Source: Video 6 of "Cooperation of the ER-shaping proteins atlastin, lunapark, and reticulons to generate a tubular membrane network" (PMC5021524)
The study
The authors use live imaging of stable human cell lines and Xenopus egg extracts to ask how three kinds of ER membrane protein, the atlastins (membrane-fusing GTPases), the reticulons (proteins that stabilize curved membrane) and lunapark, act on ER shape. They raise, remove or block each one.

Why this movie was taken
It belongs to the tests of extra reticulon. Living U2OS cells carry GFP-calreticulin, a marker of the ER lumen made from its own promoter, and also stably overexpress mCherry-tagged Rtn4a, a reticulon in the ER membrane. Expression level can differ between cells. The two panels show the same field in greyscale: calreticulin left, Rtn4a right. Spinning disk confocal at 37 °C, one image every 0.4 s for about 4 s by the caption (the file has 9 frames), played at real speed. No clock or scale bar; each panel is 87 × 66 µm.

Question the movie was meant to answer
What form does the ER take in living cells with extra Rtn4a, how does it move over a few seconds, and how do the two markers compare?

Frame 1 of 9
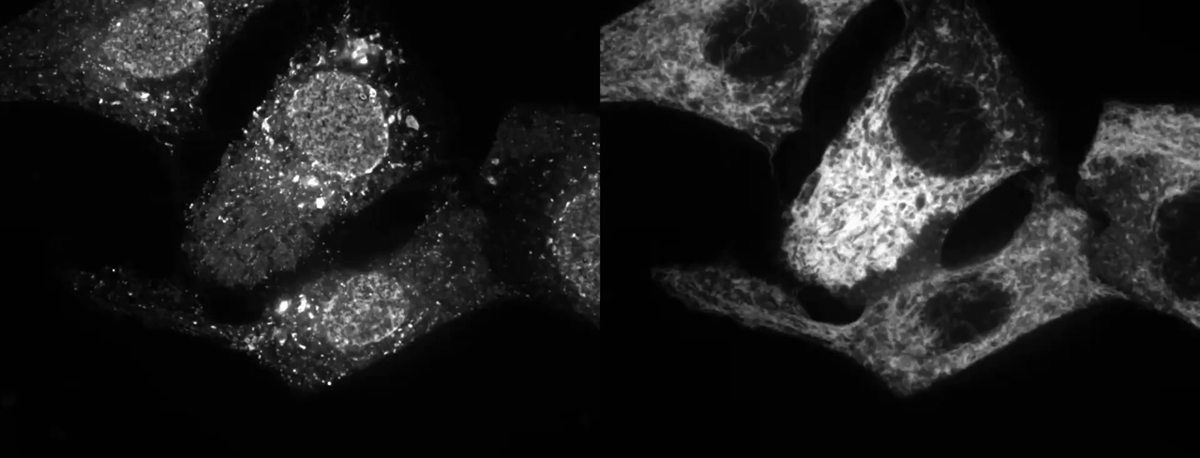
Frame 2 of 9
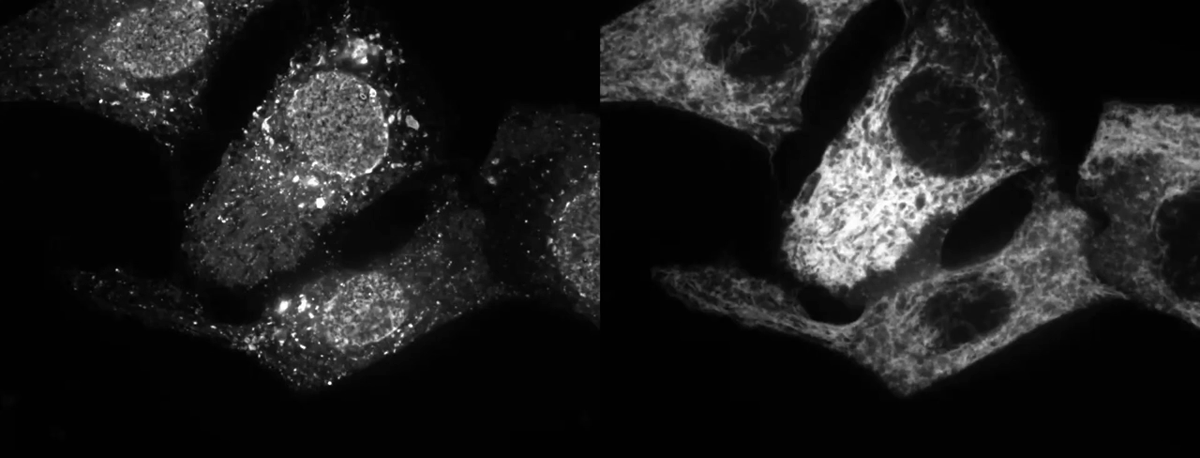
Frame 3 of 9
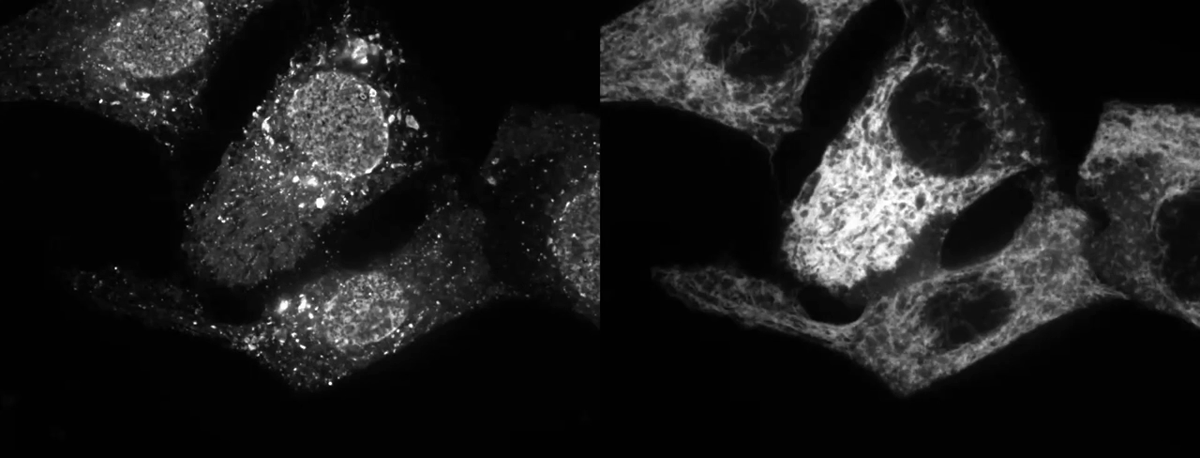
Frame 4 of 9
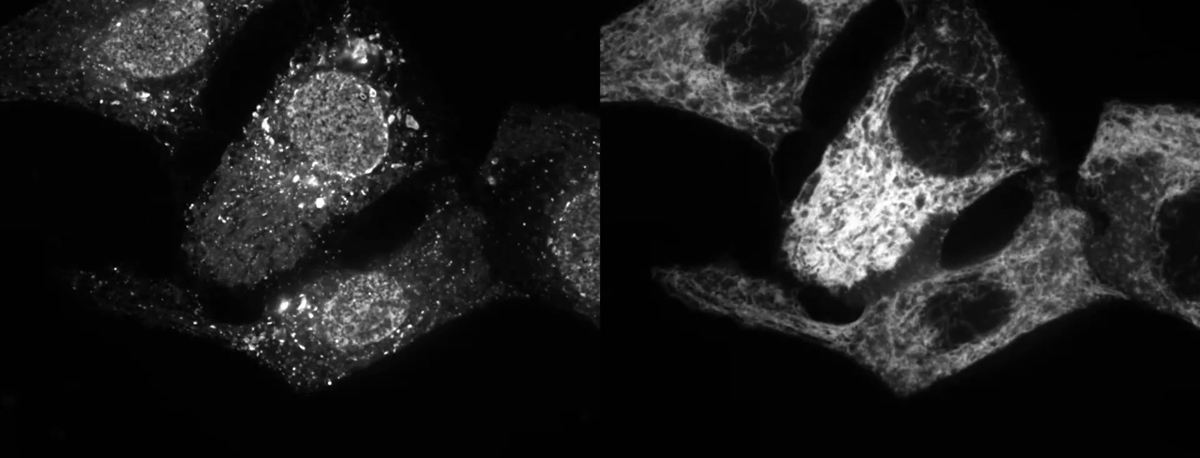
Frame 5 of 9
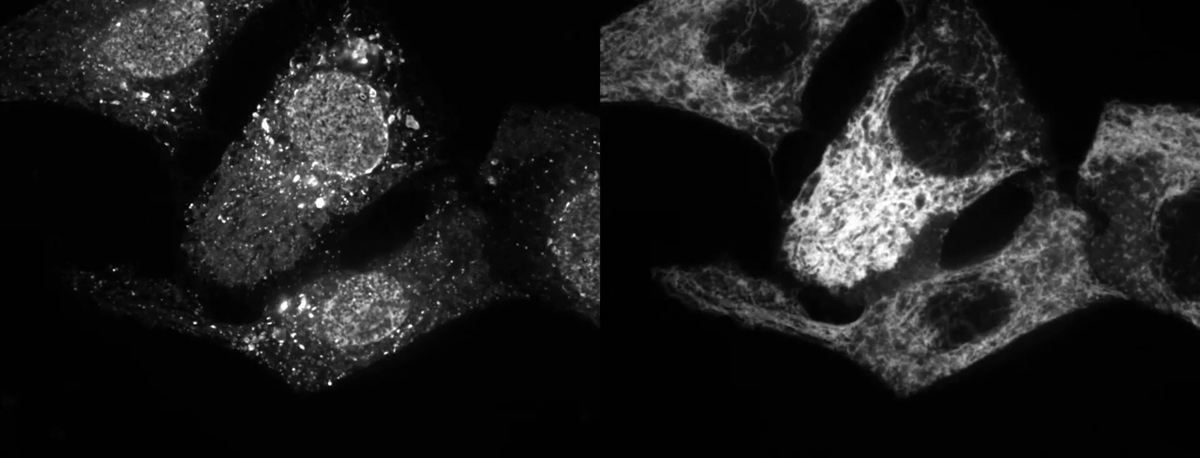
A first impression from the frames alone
Lumenal calreticulin is concentrated in puncta and bodies instead of filling the Rtn4a-rich mesh. Seen: Rtn4a forms a dense mesh of short curved strands. Calreticulin over the same cytoplasm is mostly discrete puncta plus a weak grainy haze, from the first frame to the last, so this is not a momentary lag between channels. Established: calreticulin is soluble and normally fills connected ER lumen, and reticulons stabilize high curvature. Inference: extra Rtn4a may narrow tubules until little lumen remains, so cargo collects in the remaining wide places; fragmentation into separate compartments is the rival explanation. The consequence would be that a membrane-shaping protein controls where lumenal chaperone is available.

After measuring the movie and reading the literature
Extra reticulon leaves ER lumen marker in dots
In one field of four cells making extra Rtn4a, a membrane-bending protein, a marker that normally fills the endoplasmic reticulum appears as bright dots over a weak glow that partly follows the Rtn4a mesh; the source paper already reports and explains this.

Calreticulin is a soluble lumenal protein and should light up all connected ER. In this single field of four U2OS cells with extra Rtn4a it appears as bright dots on a weak haze, while Rtn4a draws a dense mesh.

The dots are real but the wording is too strong. Calreticulin pixel values are more skewed to rare bright spots than Rtn4a in 4 of 4 cells. Yet a spot detector applied to both panels separates them more than threefold only in the central cell (1 of 4, all nine frames); in the other three the Rtn4a mesh itself yields 55-72% as many spots. The puncta mask holds 27-42% of calreticulin signal, and only 9-16% stands above local haze, so 'mostly puncta' fails in 4 of 4 cells. The haze follows the Rtn4a mesh above displaced controls in 4 of 4 cells, weakly in the lower cell (0.25) and strongly in the flat lobe of the central cell (0.71). The mesh is dim in lumenal protein, not empty.

The file has a fault: its frames are out of order, and frame 9 joins two different times, as four of four image quadrants agree for each channel. The finding does not depend on frame 9.

The cause is untested here. Bore, continuity and a second lumenal marker were not measured, and no control movie exists. Dots show no preference for Rtn4a-poor places; if anything they sit slightly on Rtn4a-rich ones outside the central cell. This does not favour wide, reticulon-poor swellings, though diffraction limits the test.

The paper already reports the phenomenon. Low-Rtn4a cells have a calreticulin network. At high Rtn4a, tubules are often depleted of calreticulin, 'suggesting that these were too narrow to accommodate luminal proteins', and fragments are described with this movie and Figure 7C, whose dots match. Two other figures set limits. Rtn4a-rich tubules can be poor in calreticulin at endogenous Rtn4a in a fixed Lnp-null cell, and Lnp-null cells with extra Rtn4a show calreticulin throughout the network, so extra Rtn4a is not sufficient by itself.

Later work covers both explanations: reticulon overexpression breaks the lumen into puncta, and RTN4a sharpens lumenal blobs.

Verdict: observation partly confirmed, interpretation plausible and the authors' own. Nothing biological is left as new.

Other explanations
1. Wide places in a continuous, narrowed ER (the first reader's preference). For: haze follows mesh; STED shows lumenal blobs with minimal RTN4a overlap. Against: puncta sit at neutral or slightly Rtn4a-rich places, though diffraction could hide minima; authors see moving fragments. About 25%.
2. Other calreticulin-positive bodies (degradative, ER-phagy, aggregates), chiefly the large perinuclear ones. For: large bright bodies near nuclei. Against: absent from the low-Rtn4a figure. About 15% for most puncta, higher for large bodies. Not tested: no lysosome marker.
3. Haze is mCherry bleed-through or blur. For: no single-label control. Against: haze slope on Rtn4a varies 0.046-0.173 between regions, where a uniform leak would give one value; display gamma could distort this. About 10%.
4. Ordinary mesh texture counted as spots. For: detector finds Rtn4a spots at 55-72% of the calreticulin density in 3 of 4 cells. Against: 16% in the central cell, and skew higher for calreticulin in 4 of 4. Explains part of the counts, not the bright spots themselves.
5. Channel lag or file faults: real in frame 9, cannot create the spots. Under 2%.

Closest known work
Nearest: PMC5021524 (source; passages and figures opened): same line, protein, dots and both explanations. Left as new: nothing biological; only rough fractions and the frame-order fault.
PMC6876568 (opened, passages): reticulon overexpression turns lumenal KDEL into bright puncta, scaling with dose in COS-7, FLIP in fly muscle; differs in reticulon and marker.
PMC6742417 (opened, passages): RTN4a overexpression sharpens and stabilizes lumenal ERmoxGFP blobs in HT-1080, STED; covers the 'wide places' idea.
PMC7835363 (opened, passages): states Rtn overexpression gives narrow tubules that break up.
Hu et al. 2008, cited by the source: searched for, not opened.

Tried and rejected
Puncta at Rtn4a minima: not found; slight upward departures instead. Dose relation: none in 4 cells, uninformative given the detector control. Spot density as evidence of a channel difference: strong in 1 of 4 cells only. Uniform bleed-through: slope not constant. Haze correlation across frame pairs as a lag test: nearly flat. Whole-frame channel registration gave a meaningless shift and was discarded; local peaks lay within about 1.4 px of zero in the four regions with clear mesh, while other boxes had weak peaks at the search edge. Movies 3-5 not opened: Xenopus, no calreticulin.

